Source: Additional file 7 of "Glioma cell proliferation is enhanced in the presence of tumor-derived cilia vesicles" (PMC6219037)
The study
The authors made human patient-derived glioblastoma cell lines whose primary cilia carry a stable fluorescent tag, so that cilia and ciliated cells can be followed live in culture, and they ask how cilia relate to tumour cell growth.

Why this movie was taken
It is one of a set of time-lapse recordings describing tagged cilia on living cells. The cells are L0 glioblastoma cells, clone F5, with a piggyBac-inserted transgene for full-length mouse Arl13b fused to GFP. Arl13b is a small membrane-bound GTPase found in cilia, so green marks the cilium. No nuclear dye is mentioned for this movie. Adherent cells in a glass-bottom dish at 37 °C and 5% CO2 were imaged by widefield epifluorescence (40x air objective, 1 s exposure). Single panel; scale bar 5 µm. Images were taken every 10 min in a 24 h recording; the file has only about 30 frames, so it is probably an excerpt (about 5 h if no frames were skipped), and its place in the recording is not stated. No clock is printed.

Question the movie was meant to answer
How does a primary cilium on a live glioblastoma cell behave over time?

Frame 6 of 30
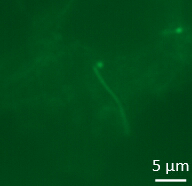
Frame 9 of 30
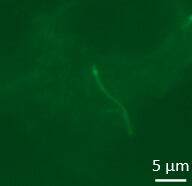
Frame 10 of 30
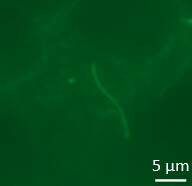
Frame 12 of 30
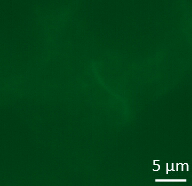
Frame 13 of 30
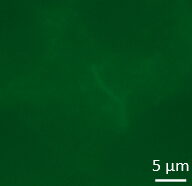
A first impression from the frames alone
Probable release of a whole Arl13b-rich bulb with the ciliary shaft left intact. Frames: the bulb is on the shaft at frame 9. At frame 10 that end is plain and in good focus, and a compact spot of similar appearance lies about 4 µm away, with no such bright free spot before. The shaft keeps its span. Knowledge: cilia can release ectosomes, and L0 cells with this transgene are reported to excise distal tips (PMC10571910). Inference: membrane left from the side or neck without removal of the axoneme, unlike severing of a tip segment. A chance vesicle plus dispersal of the bulb's Arl13b remains possible, because the separation fell between frames.

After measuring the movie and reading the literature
Cilium drops its tip bulb, shaft stays
In one cilium on a living brain-tumour cell, the bright bulb at the end disappears between two images, a free spot of similar brightness appears about 4 µm away, and the cilium does not get shorter; the paper already reports and arrows this release.

What cannot be tested comes first. The movie has no axoneme, membrane or basal marker, no test of whether the spot is outside the cell, and the separation falls in one 10 min gap. Axoneme retention, route and mechanism are therefore inferred at best.

In the single event in this movie, the observation is right. One cilium carries an Arl13b-rich bulb for nine frames. In frame 10 that end is plain and a compact spot lies about 4 µm away, where nothing above 5.5 was present in frames 1-9 and the spot reads 28.6. It is the only free spot above 20 in all 30 frames. Frames 8-10 are equally sharp and unsaturated. The shaft does not shorten: 14.1-14.5 µm in frames 6-9 and 14.8 µm in frame 10, and never shorter at any of five thresholds.

Brightness supports identity only loosely. The spot equals 93-96% of the bulb's excess in frame 9, but 57-73% of it in frame 4, 73-82% in frame 8 and 86-116% in frame 5. Whole-cilium signal fell more between frames 8 and 9, with no release, than between 9 and 10. A bulb that disperses while another vesicle enters focus is less likely, not excluded.

Three other movies, picked by the authors to show release, all show a bulb becoming separate. Only one of these three keeps its shaft length at separation (Additional file 9), and that shaft shortens later. Additional file 6, same clone, loses about 4 µm beyond the bulb, and file 5 is unmeasurable. Shaft preservation is one outcome, not a rule, and applies to two cilia here.

Release from the side or neck is the weakest part. The bulb sits beside or below the end in frames 6-9, but this was seen in one cilium, and a folded or tilted tip would look alike. A swelling growing at the opposite end after frame 16 leaves polarity unproved, although the authors label the upper end as tip and a stained clone D4 cilium has its bulb opposite the base.

The paper already reports this event. Fig. 3c is this movie and arrows the free spot at 5:08 PM, frame 10; the legend says the tip buds and floats away. Fixed puncta and bulbs with little acetylated tubulin make membrane release the authors' view too. A review lists release at tip, side and base. What I add is a length and brightness check on one event.

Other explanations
1. Bulb disperses or is retrieved while an unrelated vesicle enters focus: about 0.1. For: flux varies too much to prove identity. Against: shaft median does not rise clearly (16.5 then 17.2; 18.3 in frame 8), and no other free spot this bright occurs in 30 frames.
2. A short tip segment with axoneme is severed (a variant of release): about 0.1-0.15. Against: no shortening at any threshold. A loss under about 0.5 µm, or a tilt change, would be missed.
3. Focus or display artefact: about 0.02; frames 8-10 are equally sharp.
4. The bulb end is not the distal tip: open. No basal marker, and a swelling grows at the other end from frame 16 (peak 29.6, then 62.8 at frame 26). For distal: authors' label, and a stained clone D4 cilium with the bulb opposite PCM1.

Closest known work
Nearest: PMC6219037 (source; opened, passages): the same event in the same movie, arrowed. What is left: a length and brightness measurement of one event, and the unremarked side position in frames 6-9.
PMC10571910 (opened, passages): cites the source for distal tip excision in L0 Arl13b:GFP cells and shows puncta that may be budding; no live event in the passages read.
PMC9438925 (opened, passages): review listing ciliary vesicles from tip, along the axoneme and base, and listing the glioblastoma paper; so side release is a known kind.
PMC6699714 (opened, passages): whole-cilium shedding with axoneme; says it is unclear whether tip ectosomes contain axoneme.
PMC8789910 and PMC11724091 (abstracts only): actin-dependent ciliary fission; ectocytosis with shortening in the latter.

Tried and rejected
Exact flux conservation: first claimed from frame 9 (0.93-0.96), weakened when the other frames gave about 0.5-1.2. Whole-cilium flux drop: not decisive, since a larger drop occurs at frames 8-9 without release. Bulb flux before and after in files 6 and 9: saturated. Bleaching or focus loss as cause: rejected. An earlier free spot that moved: none in frames 1-9. Tracking after frame 11: focus fails; the faint spot right of the shaft in frames 15-18 cannot be linked. Length in file 5: contaminated by cell outlines. Shaft preservation as a rule: rejected, file 6 shortens.

